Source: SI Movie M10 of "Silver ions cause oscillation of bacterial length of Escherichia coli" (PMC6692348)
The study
The authors expose live E. coli to silver ions (Ag+), film single cells by time-lapse microscopy, measure cell length over time, and compare with untreated cells and a mathematical model.

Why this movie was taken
It is a small cropped field from the Ag+-treated experiments, used to look at how individual bacteria respond. The strain is K12 Δhns carrying a plasmid for H-NS fused to mEos3.2, but the imaging is phase contrast, so no fluorescent marker is shown; bacteria appear dark on a grey background. Log-phase cells received 60 µM Ag+ (AgNO3) and were placed under a 1% agarose pad made with growth medium and 60 µM Ag+, at room temperature, 100X objective. Single panel. Raw frames were taken every 8 s, in experiments of about 12 h; the file has fewer distinct frames, so it is probably subsampled, and its exact interval is not stated. Raw pixel size 160 nm; the black bar at top left is probably a scale bar, length not given.

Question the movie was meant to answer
How do the length, shape and number of these bacteria behave over time in the presence of Ag+?

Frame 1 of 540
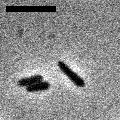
Three E. coli rods, probably still intact, sit under agarose with silver ions already around them, so this is an early exposed state rather than an untreated baseline. One rod lies alone, while two shorter ones lie side by side and staggered, possibly sisters from a recent division that slid past each other.

A growing E. coli rod lengthens by inserting new peptidoglycan along its side wall under MreB guidance, while turgor stretches the envelope. Once it has added enough length and its replicated chromosomes have separated, an FtsZ ring builds a septum at midcell and splits it in two. From other work, Ag+ enters through porins, binds thiols in respiratory enzymes and other proteins, makes the inner membrane leaky and disturbs DNA, while the Cus and CueO systems export or detoxify metal. The movie asks whether growth and division stop together, separately, or recover.

For now all three cells are uniformly phase-dark, so they have probably kept their dense cytoplasm; a lysed cell would look pale. The lone rod is about four times longer than wide with no clear midcell constriction, consistent with a cell late in its elongation phase. Its slightly narrower end may just be tilt. A single frame cannot show whether any cell is growing.

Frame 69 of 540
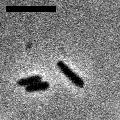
The three cells have neither grown nor divided measurably. The lone rod is the same length to within the blur of its ends and shows no constriction, and the two neighbours keep their lengths and staggered contact, whereas elongating cells would push or slide against each other. If the file spans the full 12 h or so, this stretch is about 1.5 h, long enough for untreated log-phase E. coli even at room temperature to lengthen visibly. Elongation is therefore probably stalled or very slow, though the uncertain timing makes this provisional.

All three stay evenly phase-dark and rod-shaped, so they have not lysed and their walls still hold shape. This fits growth inhibition without gross envelope rupture: silver may be starving wall synthesis of energy by poisoning respiration, or blocking thiol-dependent enzymes. Phase contrast cannot distinguish a pause while Cus and CueO clear the metal from cells already dead but intact. The lone rod's narrow end now matches the rest, supporting tilt or focus rather than true tapering.

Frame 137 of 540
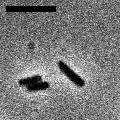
The three cells remain arrested. Again none has lengthened, pinched at midcell or divided, and the small shifts of the rods are no bigger than the drift of the field. If the file spans about 12 h, the standstill now covers roughly 3 h, long enough for untreated cells at room temperature to grow obviously and probably divide. That strengthens the case for a sustained block rather than a brief pause, though the frame interval is still uncertain.

The lone rod was already long, yet it forms no visible septum, and the shorter pair does not elongate, so growth and division appear halted together. This fits a broad loss of energy or biosynthesis better than a selective FtsZ block, which would typically leave cells elongating into filaments. Late in the interval the pair's combined outline is about 5% smaller while the lone rod keeps its size. That is close to the blur, but it could be a first slight loss of turgor or volume in those two cells. Every cell stays phase-dark, so none has visibly lost its contents. Cus and CueO may still be clearing silver before a delayed recovery, but intact dead cells would look the same.

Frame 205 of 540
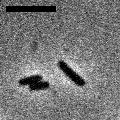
The three cells are still arrested, but they no longer look alike: the pair member nearer the lone rod is shrinking. It has shortened by roughly 12% over this interval, to about a sixth shorter than at the start, mainly because the pole lying against its partner draws back. The partner keeps its length, and the lone rod keeps its length and has no midcell constriction. Since the lone rod in the same field does not change, focus alone does not easily explain the shortening. The cell may be losing turgor or volume through a membrane that silver has made leaky; tilting would be another explanation.

All three stay phase-dark and rod-shaped, with no bulging, blebbing or sudden paling, so the peptidoglycan wall still holds and there is no lysis. Silver could still have collapsed the proton-motive force, since small-ion leakage need not change phase contrast much.

If the file spans about 12 h, the standstill now covers roughly 4.5 h. That does not exclude recovery: in liquid culture near the inhibitory dose, E. coli in Ag+ lagged for 9 or 17 h before growing exponentially (PMC4699211).

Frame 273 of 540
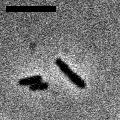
The lone rod has resumed elongating, so its arrest was a long lag and not death. Its poles move apart progressively from early in the interval, slowly at first and faster near the end, making it about 15% longer with little change in width. Side-wall peptidoglycan synthesis has therefore probably restarted. Passive swelling would be expected to widen the cell too, and a tilted rod settling flat fits the steady extension less well.

The cell must have regained enough energy and precursor supply to build envelope. Cus export and CueO may have lowered its internal silver, or the medium may have bound free Ag+; extracellular thiols at equal concentration abolish silver toxicity to other bacteria (PMC3984151). The movie cannot separate these. It shows no clear septum, so elongation has returned before visible division.

The neighbouring pair has not lengthened in the same silver, so recovery differs between cells. Its nearer member has shortened slightly further, to about a fifth below its starting length, while its partner holds steady. The shrinking cell is therefore less likely to be simply lagging, though neither is shown to be dead.

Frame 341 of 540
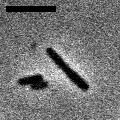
The surviving rod is now growing steadily. It has become about 45% longer at nearly constant width, gaining slightly more per step late in the interval, as expected when a larger cell has more side wall and biosynthetic machinery. If the file spans 12 h, the doubling time is roughly 2.5–3 h, plausible for room-temperature growth, so its metabolism has probably recovered substantially. One pole advances much farther than the other; uneven drag under agarose probably explains this, since E. coli inserts wall along its flank rather than at one tip.

Division still lags. The rod is over 1.6 times its starting length without separating. A faint narrowing near midcell in the latest frames could be early constriction, but it is close to the blur. Silver-induced DNA damage could delay septation through SulA, or chromosome replication may simply be catching up.

The neighbouring pair does not divide, and its members are drifting apart in state. The nearer one stays shortened and begins to look greyer, which suggests slow loss of dry mass, while its partner stays fully dark and extends by about 5%. That small gain could be very slow growth or a tilted cell settling flat.

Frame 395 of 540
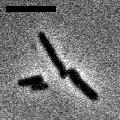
The recovered rod has divided, so the survivor regained both elongation and cytokinesis in silver. It grew about 50% longer over most of this interval, faster than before (doubling in under 2 h if the file spans 12 h), and reached roughly 2.5 times its starting length before separating. A shallow notch persists slightly off midcell, then the halves slip sideways there within a few minutes. This is probably amidases cutting the last shared septal wall, releasing compression that had built up as the bending cell grew against drag under agarose. Both daughters stay phase-dark, which argues against rupture.

FtsZ-driven septation therefore works, and chromosome segregation has probably caught up, so any SulA block was temporary. The daughters are unequal, about 57:43, perhaps because the site was chosen in an unusually long cell; both are longer than the parent was at the start.

Neither cell of the neighbouring pair divides. The nearer one is now over a quarter shorter than at the start and visibly greyer, a slow decline and not abrupt lysis; its dark partner lengthens by only a few per cent. The count rises to four through one survivor alone.

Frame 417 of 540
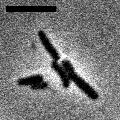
The recovered lineage is now growing and dividing repeatedly: the longer daughter has split in two, so the field holds five cells. It lengthened by roughly a fifth to a quarter, weakened slightly near its middle, then its halves stepped sideways at that point, much like the first separation. If the file spans 12 h, this came only about half an hour after that division. The site was therefore probably being prepared inside the overlong parent, where replicated chromosomes had accumulated while division lagged. The new cells, split about 54:46, are somewhat shorter than the original rod, so division is catching up with growth.

The shorter first daughter grew by roughly a quarter to a third but has not clearly divided, consistent with septation depending partly on size. The first sisters' outer poles barely move while their inner ends slide past each other, so growth is relieved by side-by-side packing under agarose.

The neighbouring pair remains arrested. Its nearer cell stays shrunken and grey beside a fully dark partner, so even two touching cells fare differently; a local drop in silver alone would not easily explain such different fates.

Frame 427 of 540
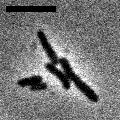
The recovered lineage is still growing, and its three cells are repacking around the new division site; none has divided again, so the count stays at five. The two newest sisters have fully parted. The inner one swings so that its new pole moves sideways out of line, while its other end stays against the undivided first daughter and a wedge-shaped gap opens between them. This confirms that the last septal wall was cut. The rotation is gradual, as expected if wall growth slowly pushes crowded cells past one another under agarose, unlike the abrupt slip at separation.

The undivided daughter is roughly a tenth longer, and its inner end now curves toward the upper sister's new pole. Growth against its neighbours is probably bending its wall. It has no clear septum; any narrowing cannot be told from the bend and the contact.

The silver-arrested pair shows no growth or division. Its nearer cell remains shorter and greyer than its partner, a lasting state by now rather than a flicker.

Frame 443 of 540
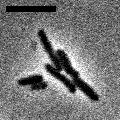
The last undivided daughter of the recovered rod has probably now split, bringing the field to six cells. A notch appears near its middle early in the interval and deepens, and by the end the two halves step sideways there, the same sign that marked both earlier separations, although the gap between the new poles is not yet resolved. The halves are nearly equal, so midcell placement looks about normal, slightly more central than in the overlong parent.

Its hooked inner end straightens as it slides up alongside the upper sister. The bend was therefore probably mostly elastic, caused by crowding, not curvature built permanently into the wall. The two newer sisters each lengthen by very roughly a fifth, about an 80–90 min doubling if the file spans 12 h. Growth has clearly not relapsed, and all the descendants share the recovery.

The arrested pair shows no growth. Its nearer cell has paled further and is now about a third shorter than at the start, while its partner stays dark; this steady decline suggests slow loss of contents, though not sudden lysis.

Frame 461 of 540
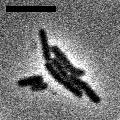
The recovered lineage has probably reached five cells, seven in the field with the arrested pair. The last frame's inferred split is confirmed: the first daughter's upper half swings its new pole outward, clear of its sister, so their shared wall has been cut. The upper sister then appears to divide too. A pale gap opens across it, its outer half pivots away, and its inner half stays wedged between the neighbouring rods. If the file spans 12 h, this came under an hour after its birth, sooner than the estimated doubling time, so these cells are probably still working through the division backlog left by the lag.

The inner sister lengthens by roughly a fifth without a clear septum. Growth and new poles are turning the chain into a side-by-side raft; its greyer middle cell probably reflects overlapping phase halos, not leakage.

The arrested pair still does not grow. Its nearer cell stays short and grey with no crowding around it to explain the loss of contrast, so slow leakage is more plausible there than in the raft.

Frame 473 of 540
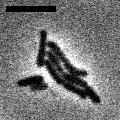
The recovered lineage is still growing in silver, and that growth now pushes it wider. No new separation is clear, so the field stays at seven, but the inner sister and the first daughter's lower half each begin to kink near mid-length, probably at new septa. The upper sister's outer half pivots by about 20° over several frames, its old pole nearly fixed while its new pole swings out past the inner sister's end. The pale gap behind it widens, confirming that the upper sister divided.

The inner sister and the first daughter's upper half each lengthen by roughly 15–20%. If the file spans 12 h, that takes about 16 minutes, a doubling in little over an hour, so biosynthesis has probably recovered well. Under agarose these rods cannot easily push apart lengthwise, and their growth probably levers the new pole aside.

The wedged middle cell now stands out as a rod with paler seams beside it, supporting crowding and halo overlap over leakage.

The arrested pair does not grow. Its nearer cell remains shrunken and grey beside its dark partner, with no abrupt loss that would mark lysis.

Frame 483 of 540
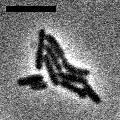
The recovered lineage is still growing in silver, and its longest cells are folding under crowding; the inner sister has probably divided as well. That cell lengthens by roughly a tenth, and the bend near its middle sharpens into a kink with a small sideways step, like those at earlier divisions. A constricting septum is a natural hinge, so growth against neighbours probably folds the rod there. No clear gap separates the halves yet, so the count is seven, probably eight or more.

Both halves of the first daughter also bend near mid-length: the upper half thins there and lengthens by about 15%, and the lower half shows a small step. These could be early septa or simple buckling. The upper sister's outer half extends by about a tenth. If the file spans 12 h, these gains take some 13 minutes, so the fast growth is sustained.

The wedged middle cell is now a distinct dark rod, again arguing against leakage. The arrested pair's nearer cell, by contrast, is still pale and short though it stands clear of the raft, so its loss of contrast is probably real. Neither of the pair grows.

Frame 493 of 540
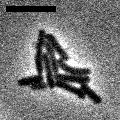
The recovered lineage is now dividing almost in step: the first daughter's upper half splits, and its lower half probably does too. In the upper half, the earlier bend sharpens, then the two sides abruptly slip past each other there. A new pole is left jutting outward and a pale gap widens behind it. That bend was therefore an early septum at least in part, so simple buckling is now a weaker explanation. The lower half shows a similar sideways step at its bend, but no resolved gap.

The inner sister's kink opens as its upper half swings its new pole out of line, which confirms that division. The lineage has at least seven cells, probably eight, or nine to ten in the field. Near-synchrony is expected from closely related cells with similar birth times and division backlog.

The upper sister's outer half lengthens by roughly 10–15% until its pole reaches the arrested pair, and it begins to bow, probably from crowding. The pair's nearer cell stays grey and short and its partner dark, and neither grows or abruptly lyses, so their neighbours' vigorous growth has not visibly revived them.

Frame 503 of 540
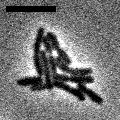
The recovered lineage is still elongating in silver, its cells are packing tightly, and new divisions are probably starting inside the raft. The outer cell beside the raft lengthens by roughly 10–15%, and its free pole slides down beside its neighbour, turning an end-to-side contact into a short flank overlap. Late in the interval its body steps at mid-length, the sign that marked earlier separations. A pale spot also opens across the wedged middle cell, which has probably split. The horizontal rods gain about a tenth, and the bowed rod next to the arrested pair extends its far pole past its neighbour while staying curved. If the file spans 12 h, this took about 13 minutes, so growth has not slowed noticeably.

At the far end of the chain, two rods now overlap with separate poles, which makes the first daughter's probable last split more secure. The lineage is therefore at least eight and probably nine or ten. The slit between the upright rods greys over as they close up, as crowding and overlapping phase halos would produce, so it does not suggest leakage.

The arrested pair shows no growth despite contact with growing relatives.

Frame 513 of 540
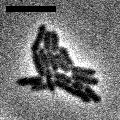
The recovered lineage is going through another burst of cell separation in silver, with new poles appearing at several sites within a short time. Both rods lying across the raft part into inner and outer cells: a pale gap opens across each, at nearly the same level, and persists. The step in the outer cell along the raft's flank opens into a gap, leaving one short upright and one diagonal cell. Last, the outermost diagonal rod splits as its far part swings in against its neighbour and closes the slit between them, probably releasing stored compression once the septal wall was cut. Cells born in one round about half an hour to an hour earlier, if the file spans 12 h, are thus dividing together, as close relatives should.

The bowed rod beside the arrested pair sharpens into a kink at mid-length, probably a septum acting as a hinge, though no gap shows yet. The lineage now has about twelve or thirteen cells, but crowding prevents an exact number.

The arrested pair still does not lengthen, while a growing relative pushes its pole past their inner ends.

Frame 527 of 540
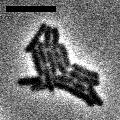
The bowed rod beside the arrested pair has divided, confirming that its kink was a septal hinge. Its kink sharpens early in the interval, then the upper half's new pole steps out of line and keeps swinging outward while its old pole stays nearly fixed against the neighbouring uprights. The last shared septal wall has therefore been cut, and growth in the crowded raft probably levers the freed pole aside. That half lengthens by roughly 20%; if the file spans 12 h, this takes about 19 minutes, so growth in silver remains fast.

The upright rods push farther outward and line up, while the rods fanned across the other side of the colony turn by about 15° and close into a nearly parallel bundle. This is probably mechanical alignment of growing rods under agarose, not active movement. The lineage gains at least one cell, but overlapping phase halos still prevent an exact count.

The arrested pair shows no growth, so the split fates persist.

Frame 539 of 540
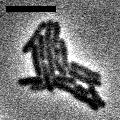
The recovered lineage is still growing in silver as the movie ends, and its growth is straining the packed colony. The upright rods push their free ends farther outward by very roughly a tenth of the raft's length, and the two parallel rods on the opposite side lengthen by about 10–15%. If the file spans 12 h, this took some 16 minutes, so growth remains fast. I see no clear new division.

A lens-shaped gap opens gradually between those two rods and the long cells beside them, so the tight bundling in my last note was only temporary. Cells pinned at their ends probably bow apart as they lengthen. The bordering rods stay dark, so this is not lysis.

The arrested pair has not divided: one member ends dark and rod-shaped, the other short and grey. One survivor therefore resumed elongation after a long lag, then divided, and founded the whole microcolony. The movie cannot show whether tolerance, silver export or local silver loss made the difference, or whether the pair is dead, though the grey cell has probably lost some of its contents.

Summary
*E. coli* grows by inserting wall along its flank, powered by metabolism, and divides when FtsZ builds a septum. Silver is known to poison thiol-dependent enzymes and membranes. Here three rods in silver neither grew nor divided through frame 205, about 4.5 h if the file spans 12 h (all times assume this). Soon afterwards (about 4.7–5 h) the lone rod resumed elongating. It was about 45% longer than at frame 273 by frame 341 (1.7 times its starting length) and divided just before frame 395 (about 8.7 h) at roughly 2.5 times its starting length. Its descendants then divided in quick succession, and growth under agarose bent, slid and stacked them into a folded raft of roughly fourteen cells by frame 539. The neighbouring pair never divided: one member shrank by about a third and slowly paled, while the other stayed dark and nearly unchanged in length. Metabolism, wall synthesis and septation therefore recovered in one cell, but whether through silver export, tolerance or local silver loss is not shown.

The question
The movie answers this clearly for these three cells and partly for silver's effect in general. Length followed three courses: the lone rod stayed constant during a long lag (frames 1–205) and then grew; the pair member nearer to it shortened progressively from about frame 130; its partner changed by no more than about a tenth. Shape stayed rod-like; the survivor became overlong before dividing, and its crowded descendants bent (483–539). Number stayed at three until the first division (by 395), reached five by 417, probably six by 443, seven by 461, about ten by 493 and roughly sixteen by the end, through one lineage. Late counts are uncertain because phase halos overlap. In liquid culture too, silver can give a long lag followed by near-normal growth (PMC4699211), in one study because survivors regrow after most cells are killed (PMC13340094). Three cells, no untreated control here and an unstated interval prevent estimates of survival or exact rates.

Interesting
1. The pair's nearer cell shortens steadily, by about a sixth at frame 205, a fifth at 273 and a third at 443, and it pales from about frame 300 while its touching partner stays dark. Lone cells in two companion films of the study, whose treatment is not labelled here, also shorten, by about 15–20%. This could be turgor loss and slow leakage of contents. Confidence in the shrinkage is fairly high, in its cause low. The partner extends by about a tenth between frames 270 and 390, then stops, which may be abortive recovery or a cell settling flat. Propidium iodide, a membrane-potential dye and fluorescent outlines would test these.

2. Growth accelerates within the first recovering rod, from a doubling time of nearly 3 h just after the lag to under 2 h before its division, and to roughly 1–1.5 h in descendants. Silver may be diluted, exported or bound by medium. Confidence in the trend is moderate; the absolute times depend on the timing assumption. Adding cells late to aged silver pads, and comparing Δcus and ΔcueO strains, would separate these.

3. Elongation returned well before division, by nearly 4 h, then divisions clustered. Chromosome damage or SulA may have delayed septation. The delay is fairly secure, its cause speculative. FtsZ and nucleoid markers, an SOS reporter and a ΔsulA strain would test it.

